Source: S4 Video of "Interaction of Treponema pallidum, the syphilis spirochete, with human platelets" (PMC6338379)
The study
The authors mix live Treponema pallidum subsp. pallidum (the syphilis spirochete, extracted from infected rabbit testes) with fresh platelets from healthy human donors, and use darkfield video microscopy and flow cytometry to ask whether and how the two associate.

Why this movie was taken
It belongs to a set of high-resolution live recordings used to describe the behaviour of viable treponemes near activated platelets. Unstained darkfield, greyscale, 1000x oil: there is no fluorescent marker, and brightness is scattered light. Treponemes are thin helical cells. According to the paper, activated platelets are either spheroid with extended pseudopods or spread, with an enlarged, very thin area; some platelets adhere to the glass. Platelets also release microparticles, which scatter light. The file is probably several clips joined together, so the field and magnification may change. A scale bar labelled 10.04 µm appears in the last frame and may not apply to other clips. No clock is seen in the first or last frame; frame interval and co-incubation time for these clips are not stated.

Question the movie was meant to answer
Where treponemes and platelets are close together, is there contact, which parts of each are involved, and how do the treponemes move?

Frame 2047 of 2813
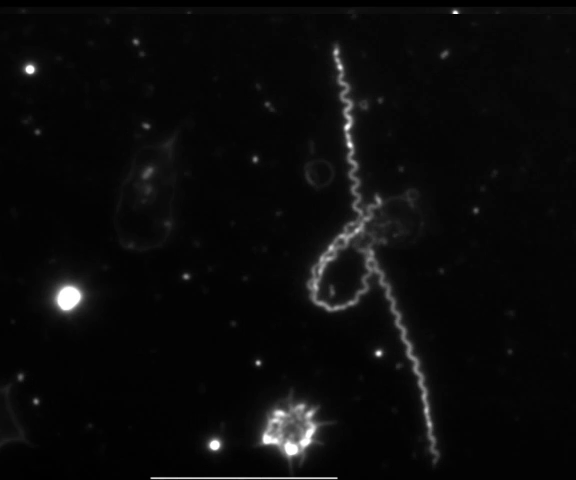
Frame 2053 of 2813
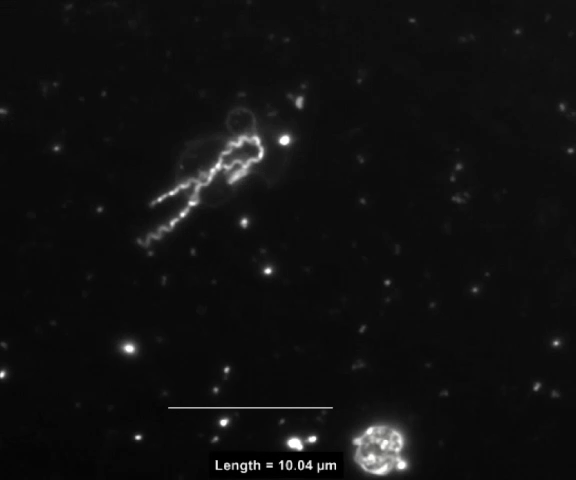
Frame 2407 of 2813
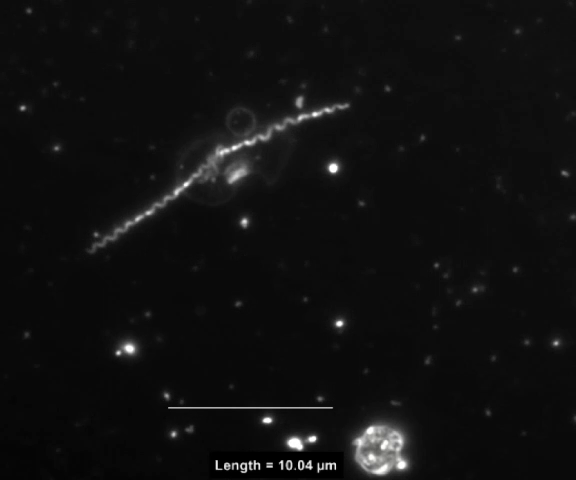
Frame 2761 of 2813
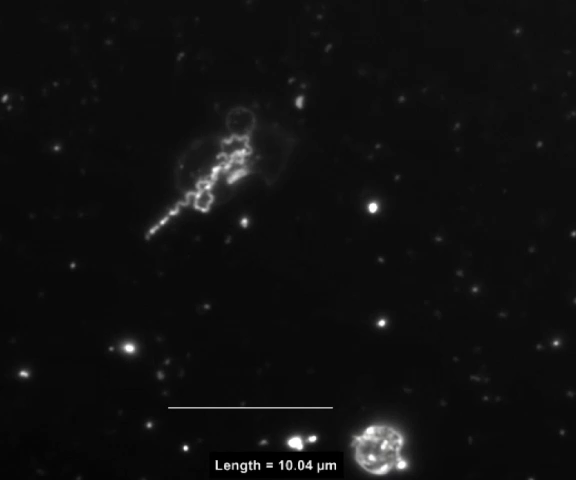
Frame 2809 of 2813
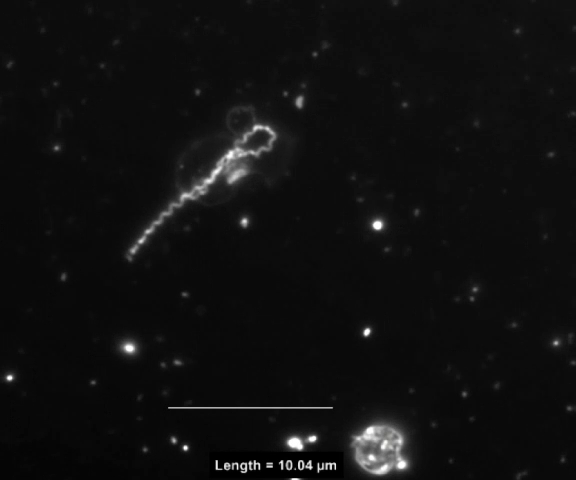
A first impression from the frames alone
A treponeme crosses the platelet lengthwise, then goes back without turning round, and the pair returns to the same patch of sheet. Seen: three free ends at 2086 and again near 2488 imply two cells. They slide apart to about 20 µm by the scale bar (2247-2327), slide back, form an arm plus loop (2568-2648), bunch up (2728-2761) and partly unfold (2809). The overlap stays over the sheet beside the dense centre. Known: spirochetes can reverse by changing the rotation of their periplasmic flagella. Inference: a shuttle with slack, in which a cell explores from a retained overlap and returns, fits better than a fixed anchor. The frames cannot show whether the platelet or the partner cell provides the hold, or whether the return is active reversal or recoil.

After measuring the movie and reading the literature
Syphilis bacterium shuttles across a platelet and back
In one clip, one syphilis bacterium slides its whole length across a blood platelet and then backs out without turning round; the paper already shows this clip, and a Lyme disease relative was filmed doing the same on a platelet in 2008.

The decisive controls are missing: there is no overlapping pair without a platelet, and the main clip, kept at every fifth frame, is too sparse to establish rotation direction before and after the turnaround. What follows concerns one pair on one platelet.

The movement is real. Three free ends are visible before and after the stretch. One of the two treponemes slides lengthwise through the contact: as its right tip goes out its lower tip comes in (r = -0.94, 20 frames), and the reverse on return (r = -0.97, 12 frames), the two arms summing to about 9.7 µm, one cell length. It crosses and backs out without turning round. The second cell only extends and comes back, bowing into a loop.

The idea of exploring from a retained overlap needs correcting. At full stretch the pair spans 20.1 µm, about two single lengths, so little overlap is left; the constant is the patch of sheet.

Passive recoil fits poorly. The returning cell ends with about 9.5 µm beyond the opposite side. S2 Video shows the same platelet with every frame kept; there helical crests stay nearly still while the body slides at 1.8-1.9 µm/s, whereas frames shifted artificially give crests moving with the body. Two arm movements in the main clip agree. Evidence the other way: the outward right arm is too noisy to decide, the left arm's return depends on the quality cut, crests slip inward during a stall, and one S2 extension looks carried, though its tip was uncoiling. In S2 one cell finally leaves while its partner stays, so the hold is not a permanent anchor. Whether the partner shares the hold is untested, as is motor reversal.

None of this is new as behaviour. Fig 4C is this clip, described as coiling with translation and extension by one or both treponemes; the text defines the class by rapid back and forth translations; S3 Fig follows the same platelet through leaving and re-engaging; Fig 5C plots the speeds, which ours bracket. Borrelia was filmed in 2008 making 28 measured crossings of a platelet, stopping at each end and reversing. T. pallidum reversal with alternating poles is reported on epithelial cells.

The independent repeat count is 0 of 5 other movies; S2 is the same platelet. The near-simultaneous turnaround of both cells is one event, and their outward moves were not synchronous, so no coordination is claimed. The finding is real, ordinary and already in the source.

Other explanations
(1) Passive recoil or pulling: about 7%. For: the S2 upper-left extension looks carried, and R out is too noisy to exclude it. Against: overshoot, and crests not riding with the body in 3 well-resolved slides (S2 two, main clip B out) plus R back.
(2) The partner cell gives or shares the hold: about 15-20%, not excluded. For: the two bodies touch for long periods. Against: near-zero overlap at full stretch; in S2 one cell leaves while the other stays.
(3) One long dividing cell: under 5%. Against: three free ends, constant 9.7 µm body, full separation in S2/S3 Fig.
(4) Different cells going out and back: under 5%. Against: R/B antiphase with the same sum both ways.
(5) Flow: under 5%. Arms extend in opposite directions and retract together.

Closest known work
PMC2237901 (opened in full), Malawista & Chevance 2008, nearest: Borrelia burgdorferi tethered to a platelet made 28 measured end-to-end crossings, stopped short at each end, then reversed; explained by bidirectional motors and ligand-receptor complexes sliding along the outer sheath. Same behaviour and explanation. Differs: species, about 27 µm/s against 1-3 here, one cell rather than a pair.
PMC13720188 (passages opened), 2026: T. pallidum on epithelial cells shows back-and-forth reversal using alternating poles, crawling and single-pole attachment, and cites this platelet paper.
PMC7434897 (passages opened): Leptospira reverses more often with one end in gel, 'trial-and-error'; no platelet.
PMC7419657 (search opening only): Leptospira crawling on host cells.
PMC6338379: source paper (opened).
Left as new: only measurements (constant body length, crests not riding with the body) on one pair; no new behaviour.

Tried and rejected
Claim that wave direction reverses at the turnaround in the main clip: withdrawn as untested, since a full-wavelength alias cannot be excluded and R out is noisy. S2 upper-left extension (8 of 10 pairs) as a rotation test: rejected because the tip was uncoiling, although it went against the active reading. First kymograph with a polynomial axis fit: too noisy in the main clip. Automatic end detection in bunched frames 2696-2811: unreliable, nothing claimed. Search for coordinated reversal in spirochete pairs: nothing relevant.

